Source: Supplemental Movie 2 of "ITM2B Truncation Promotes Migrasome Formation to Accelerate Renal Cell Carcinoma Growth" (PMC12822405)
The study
The authors work with human renal cell carcinoma cells (786-O) and ask what the transmembrane protein ITM2B, which is often cut into shorter forms, does in these cells. They are interested in retraction fibers, the thin membrane strands left behind a migrating cell, and in migrasomes, vesicular organelles that grow on those fibers.

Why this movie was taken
It is part of the description of where ITM2B is in living cells over time. 786-O cells express ITM2B tagged with GFP (green, the only marker). GFP is on the N-terminal side, so green can report both full-length protein and its N-terminal fragment. For migrasome imaging, cells were filmed alive on fibronectin-coated glass. Single panel, one field. The printed clock runs from 00:00 to 03:58; its units are not stated, but hours:minutes is likely (about 1.2 min per distinct frame). No scale bar is visible in the frames supplied.

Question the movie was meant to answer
Where is the GFP-ITM2B signal, and how does its distribution change over time as the cell migrates?

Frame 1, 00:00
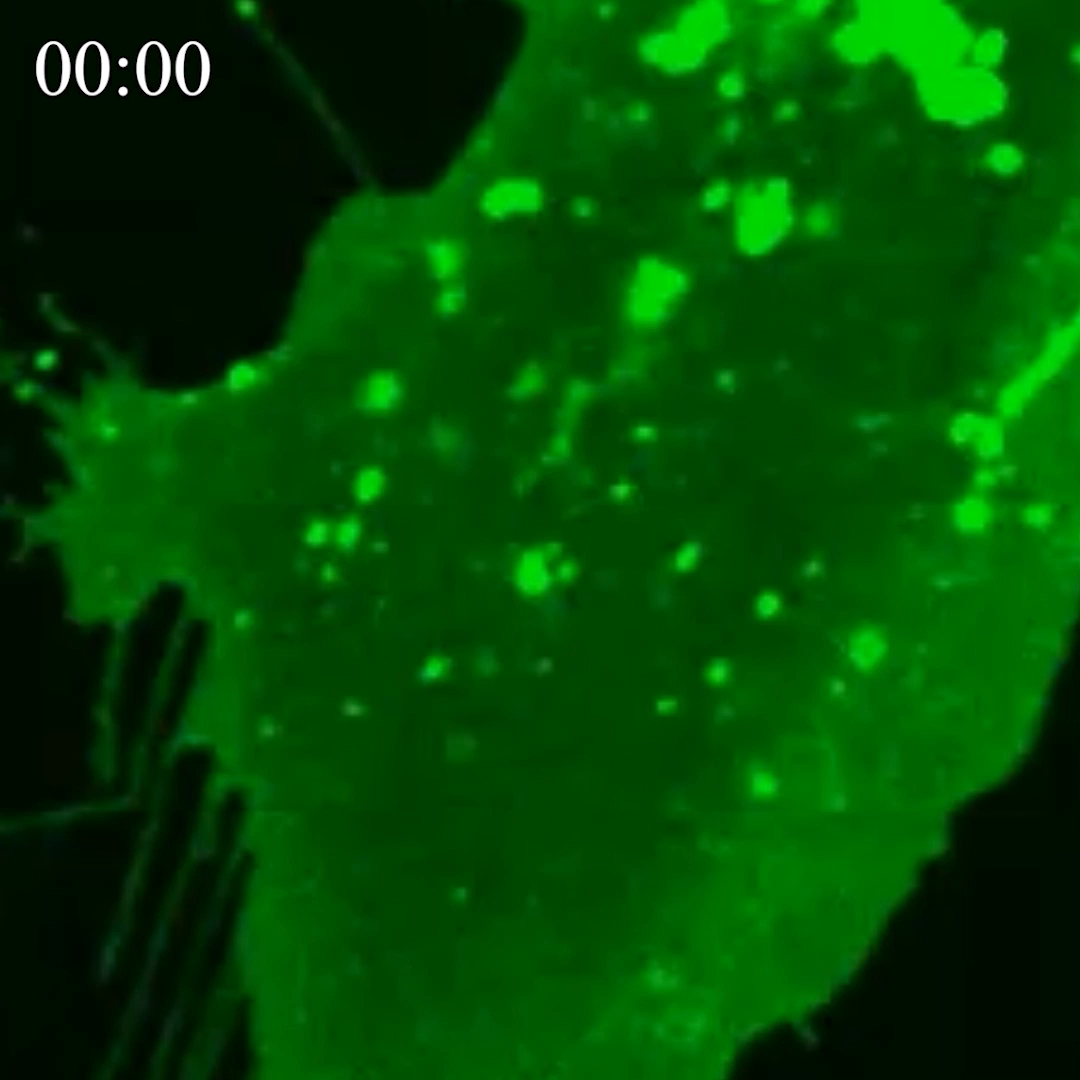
This 786-O renal carcinoma cell spreads on fibronectin and carries GFP-ITM2B both in its surface membrane and in many internal compartments. ITM2B is a type II transmembrane protein: it is made in the ER, passes through the Golgi and can reach the plasma membrane and endosomes, while proteases trim it along the way. Because GFP sits on the N-terminal, cytosolic side, the signal cannot separate full-length protein from membrane-bound N-terminal fragments, or from a released intracellular piece.

Migrating cells leave membrane tethers, retraction fibers, where the rear withdraws from its adhesions, and migrasomes can swell on them. The movie asks whether ITM2B enters these structures and how it redistributes as the cell moves.

At the start, ITM2B outlines the cell's thin margins, and discrete puncta, probably endosomes or lysosomes, dot the interior. The large saturated clusters may be Golgi or crowded late endosomes, perhaps enlarged by overexpression. Along one flank, thin, roughly parallel ITM2B-positive strands run from the scalloped edge, as retraction fibers would; a separate long strand ends in a bright spot, a possible migrasome. One frame cannot show whether that edge is retracting, or whether the spots beside its spiky protrusion are growing.

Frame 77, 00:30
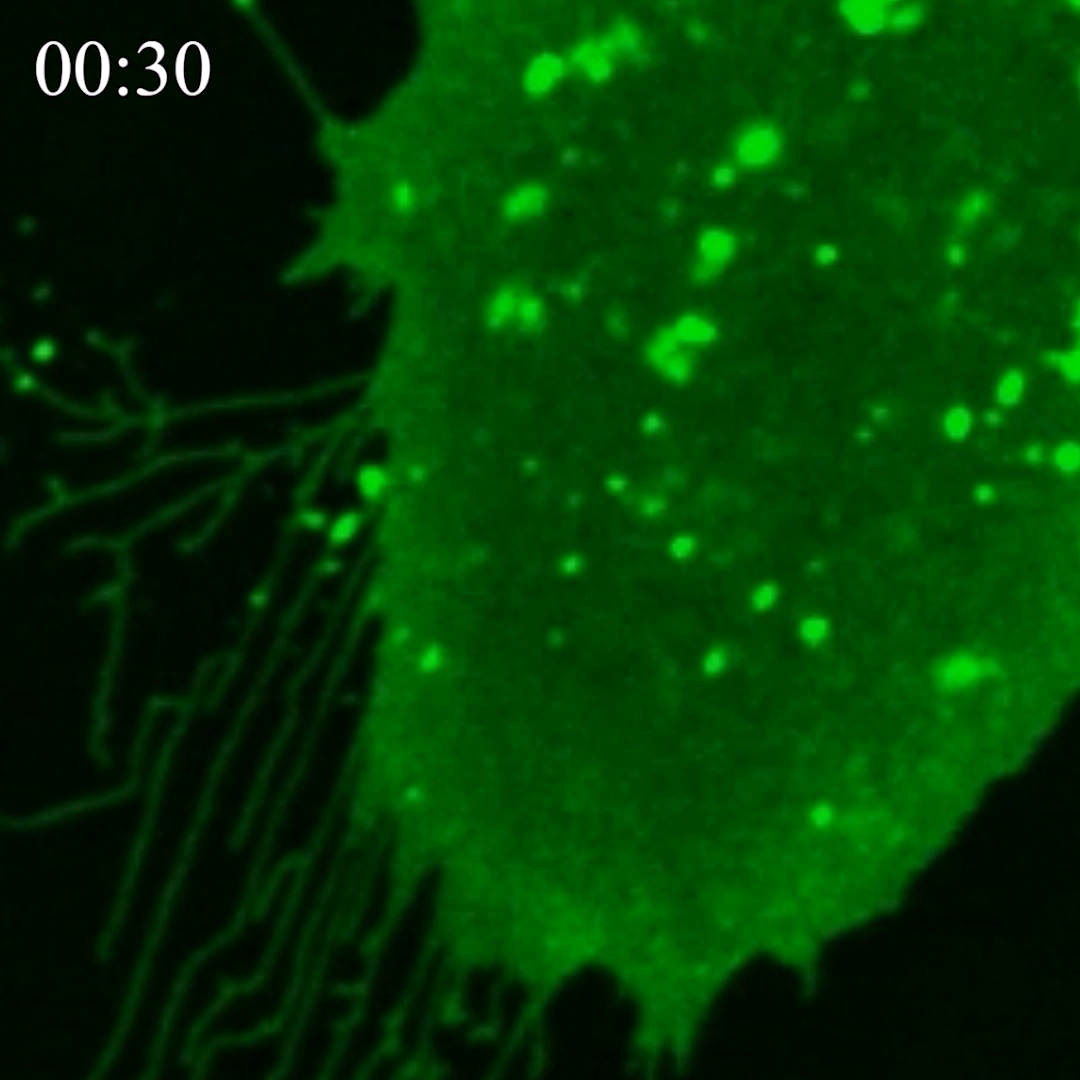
The cell is withdrawing its flank and lower end, and the ITM2B-positive strands are confirmed as retraction fibers: they lengthen as the edge recedes while their outer parts stay put. The spiky protrusion collapsed mostly by 00:15, leaving a branched fiber network. Afterward the lower margin pulled into concave arcs between pointed tips, probably where adhesions still resist contraction. Kinks in the fibers suggest pinning to the fibronectin. ITM2B remains in this membrane, although compression in the early frames rules out judging enrichment.

A small group of bright puncta near the flank barely moved; the edge passed over them, and by 00:30 they sit among the fibers. My earlier endosome label therefore looks doubtful for this group. They may be surface-anchored structures or early migrasomes, but they were already bright before exposure, so this is not visible growth. The older outlying spots have not clearly enlarged either.

Deeper ITM2B clusters shift, string out and regroup, as mobile endolysosomal compartments would.

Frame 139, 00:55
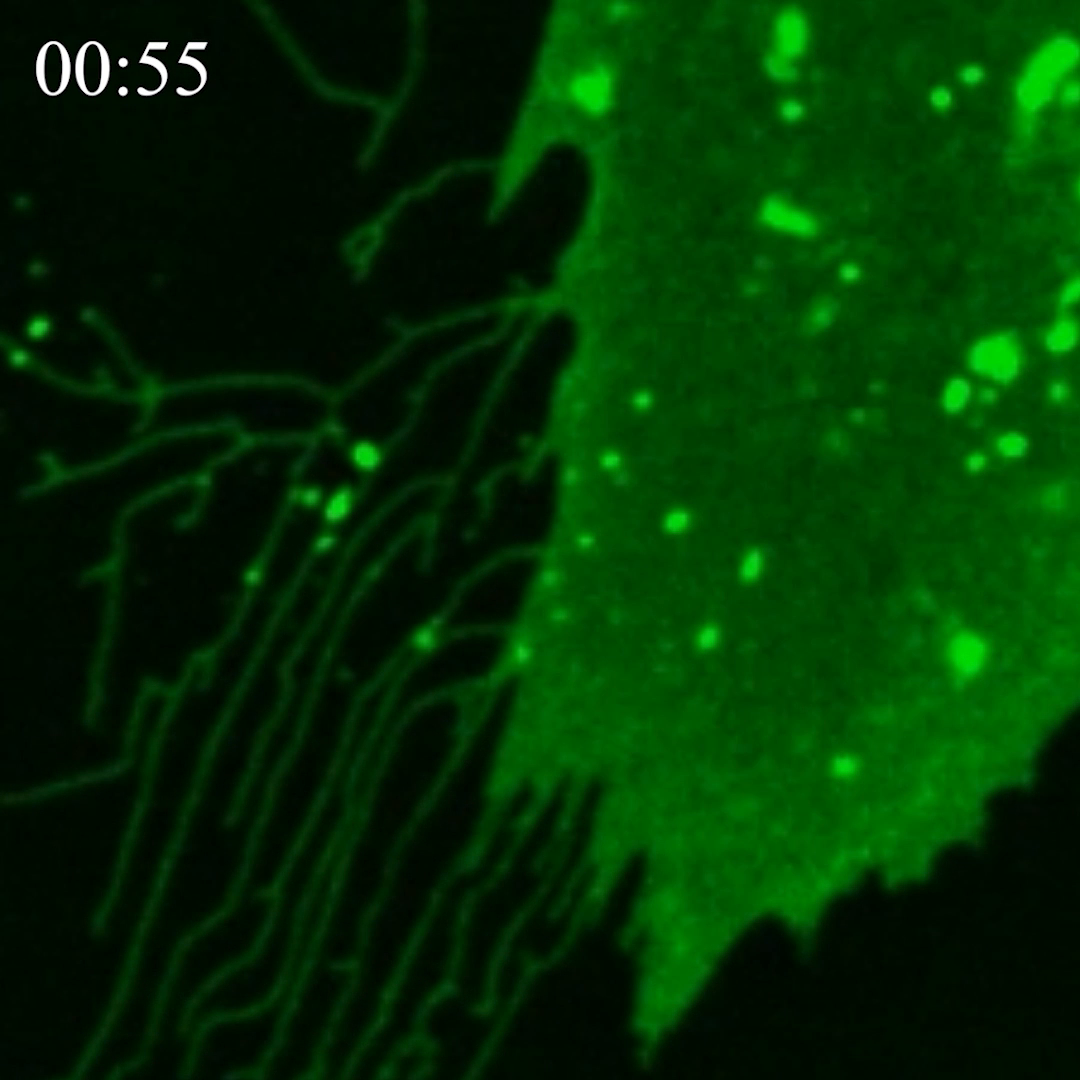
The cell keeps withdrawing its left flank at a fairly steady pace, spinning more plasma membrane out into ITM2B-positive retraction fibers. Their outer stretches keep their layout, while newly drawn segments bend toward the retreating edge, so the fibers record a turn toward sideways withdrawal. The upper flank's small protrusion also collapsed, leaving a looped fiber. The lower margin was not simply retracting: it filled in its concave arcs by about 00:43, probably by brief re-spreading, then pulled back into teeth around a persistent pointed tip.

A punctum that lay inside the flank at 00:30 is now outside on a fiber, repeating the earlier exposure. Allowing for a small drift of the whole field, several puncta still beneath the cell also hold position on the substrate while larger clusters move and regroup. My endosome label is therefore doubtful for these too; they may be ventral, surface-anchored structures, or older deposits the cell had covered. Exposed puncta show no clear swelling, so migrasome growth remains unproven.

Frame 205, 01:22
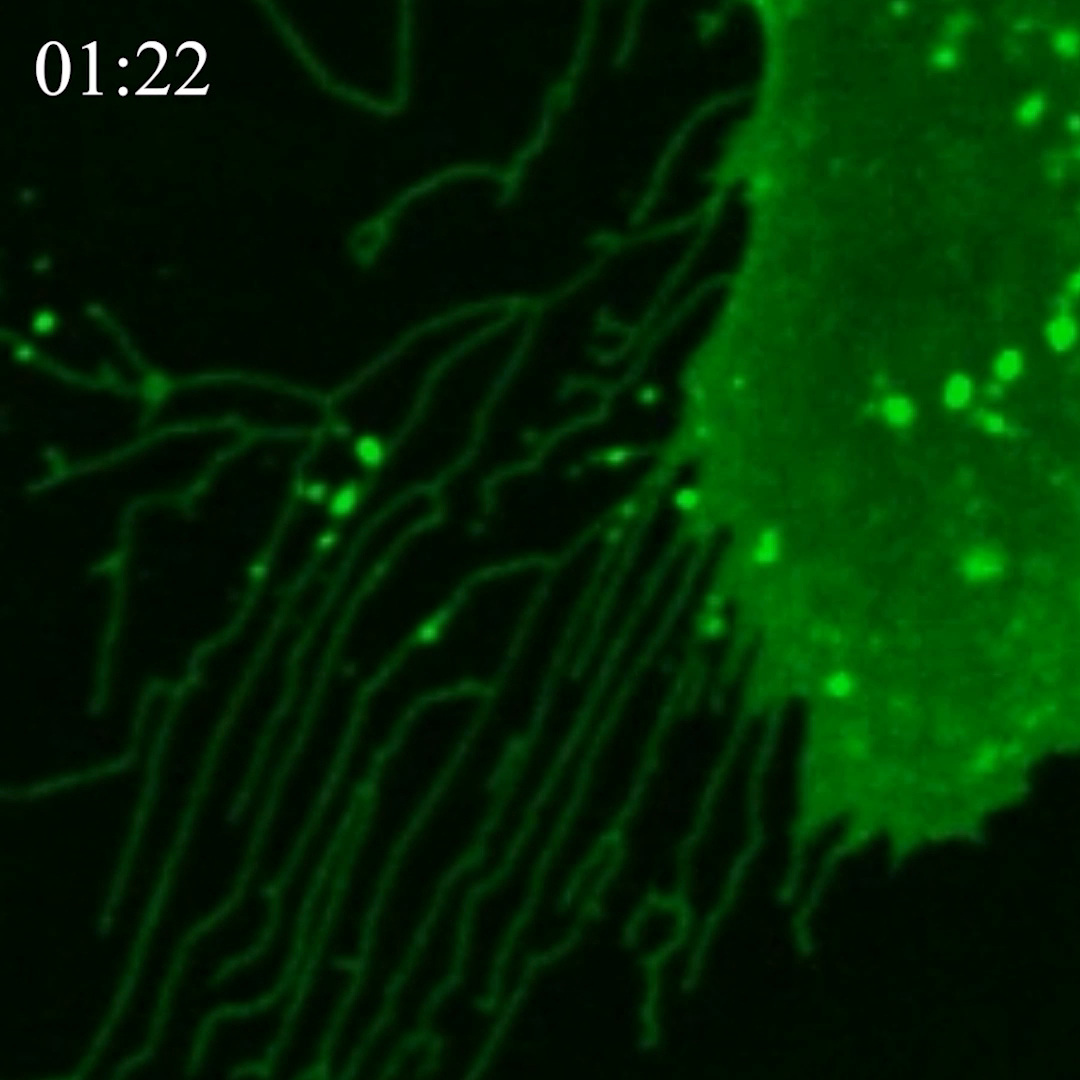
The cell keeps moving away from its left flank at a steady pace, and its trailing membrane is drawn into an ever denser array of ITM2B-positive retraction fibers. The long pointed tip yielded by about 01:04, probably as its adhesion let go or its connecting membrane thinned, leaving a looped tether. The upper protrusion also narrowed and became a bent fiber.

Two flank puncta stayed almost fixed to the substrate while the edge passed over them; one now appears drawn out along a fiber. Another broke into a dimmer pair as the margin crossed it, so exposure can remodel these structures. The puncta are not all anchored, however: one near the lower margin moved inward with the retreating edge, as an internal endosome or loosely held membrane structure might.

An outer branch point on an older fiber has become a rounder bead. Migrasomes are known to form at such junctions, making this the first plausible candidate for local swelling, though it is still small. Deep ITM2B clusters continue to regroup.

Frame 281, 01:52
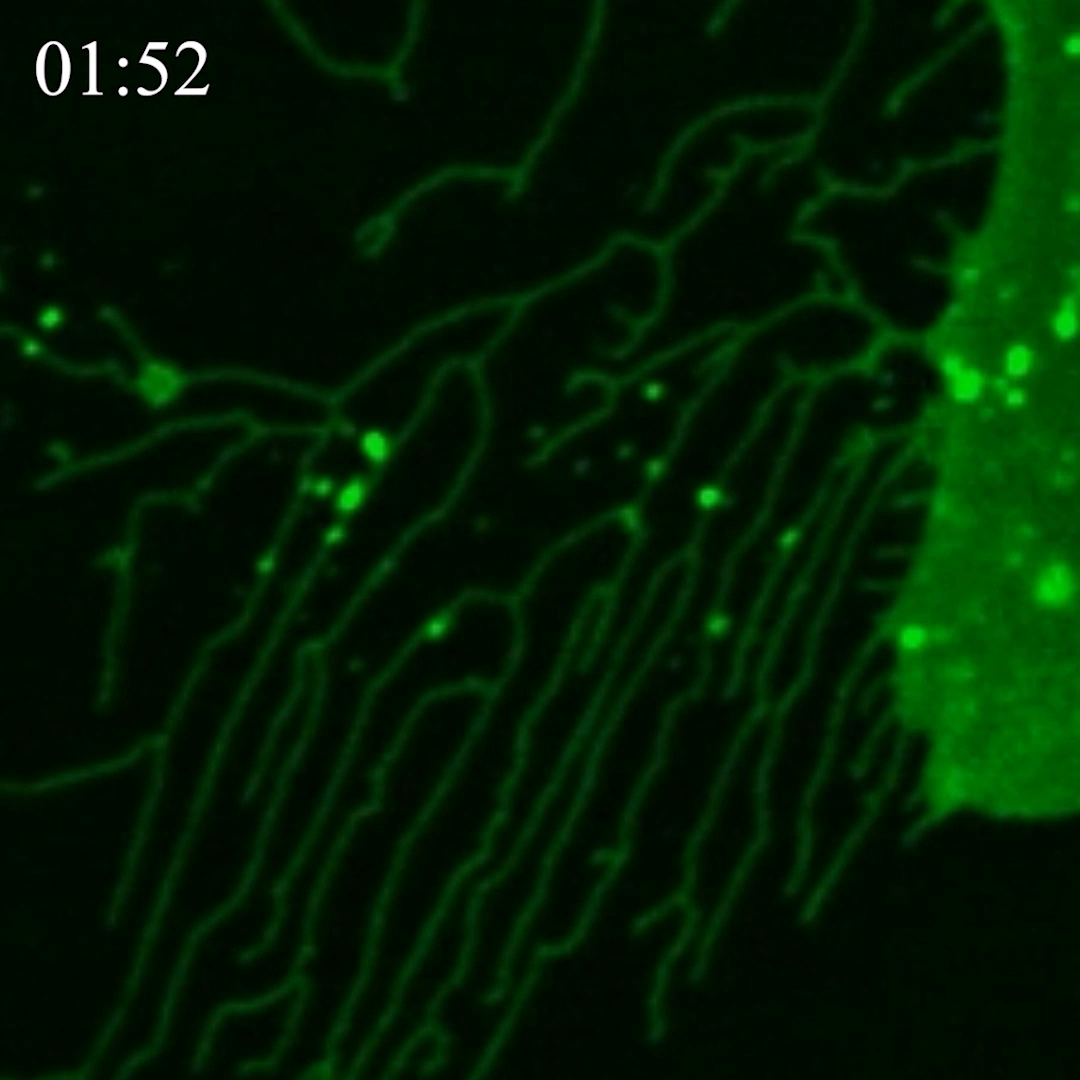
The clearest event is local swelling of a retraction fiber: the bead at the outer branch point grew into a rounder body, roughly 1.5 times wider than at 01:22, while bright puncta nearby stayed about the same size. Between about 01:42 and 01:46 a short side spur of the bead withdrew into it, so the bead probably took in that membrane. This strengthens the migrasome interpretation. ITM2B is in its membrane, but one marker cannot show that it drives the growth.

The cell kept withdrawing fairly steadily. A broad point on its flank collapsed by 01:52 into a branching tether where several fibers converge, probably as membrane narrowed between remaining adhesions. The looped lower tether also opened into a forked one.

The puncta at the margin met different fates. Two stayed behind almost in place. Another apparently split, leaving a dim remnant on a fiber while a brighter part followed the edge to an internal cluster. A lower one held still until the edge reached it, then was carried along, suggesting its anchorage gave way.

Several large clusters I called mobile barely shifted on the substrate, so that description does not fit them all.

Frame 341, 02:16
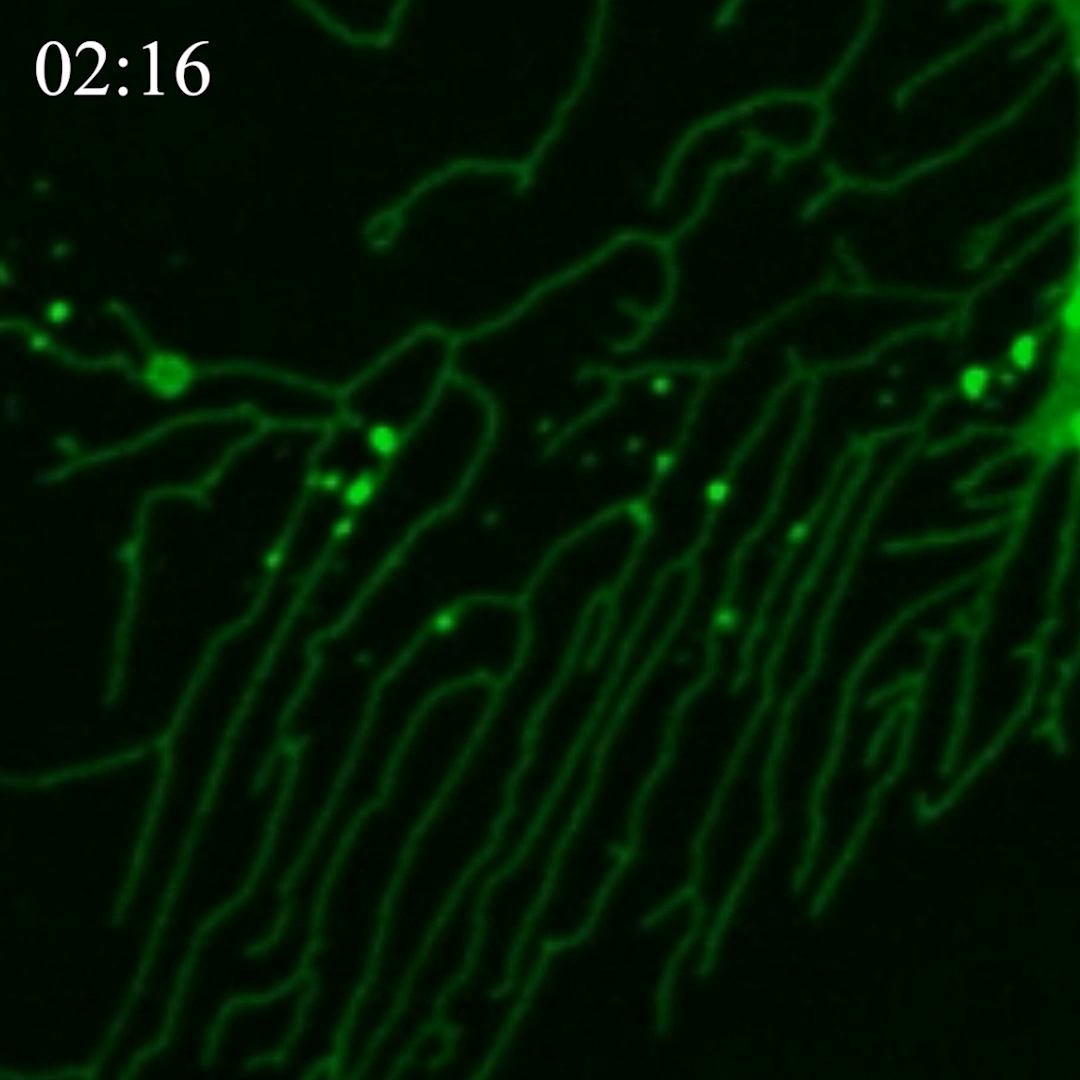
The cell has now largely migrated out of the field, leaving a stationary network of ITM2B-positive retraction fibers. Its flank withdrew steadily. The lower end lost its area fastest at about 02:02–02:08, narrowing while its tip stayed in place; the tip then let go at about 02:10–02:11. Its remaining membrane was drawn into forked tethers, so its last adhesions probably held until the tapering end could no longer resist the pull.

Two large bright clusters at the margin stayed almost fixed to the substrate while the edge passed over them, and by 02:16 both lie outside. They therefore behaved like surface-anchored or already deposited structures, and my original Golgi/late-endosome reading is doubtful for this pair. The lower punctum instead kept travelling with the edge, as an internal compartment might.

The branch-point bead is rounder and only slightly larger, with a rim brighter than its centre, fitting ITM2B in the membrane of a vesicular migrasome. Nearby puncta show no clear growth.

Older fibers are not fully fixed, as I implied: a few junctions shifted, one loop shortened and a cross-link disappeared, probably through tension and local detachment.

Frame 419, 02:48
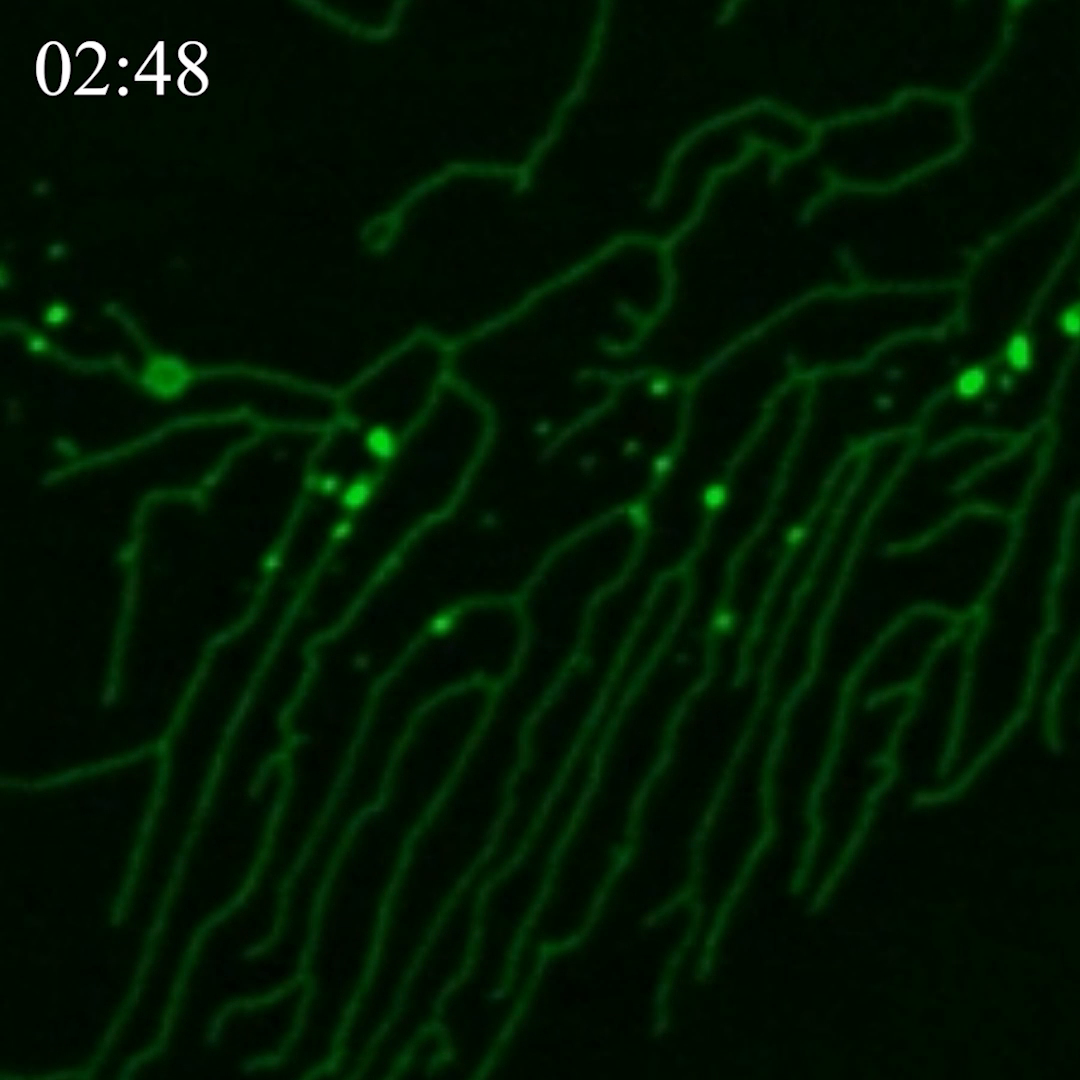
The cell body has now left the field, and its trailing membrane persists as a largely stationary network of ITM2B-positive retraction fibers. Withdrawal was not one-way: as the last flank cleared, by about 02:21, a lobe higher up pushed back into view from about 02:18, was largest at about 02:24, then withdrew by about 02:42. Fibers joined to it swung with it and were left as a looped tether, so these fibers were still mechanically linked to the cell. Some still run out of view, so I cannot tell whether they remain joined.

A third bright cluster at the margin was left almost in place beside the earlier pair, extending the pattern of surface-anchored or deposited structures.

The fibers relax after the edge departs: a frayed patch on one upper fiber resolved into a thin strand, kinks smoothed and some short side branches shortened or merged, probably because membrane tension pulls loosely attached stretches straight while firmer adhesions hold the rest. ITM2B stays visible throughout.

The branch-point bead fluctuated in size without net enlargement, and no nearby punctum has swollen, so migrasome-like growth remains confined to that one site in this field.

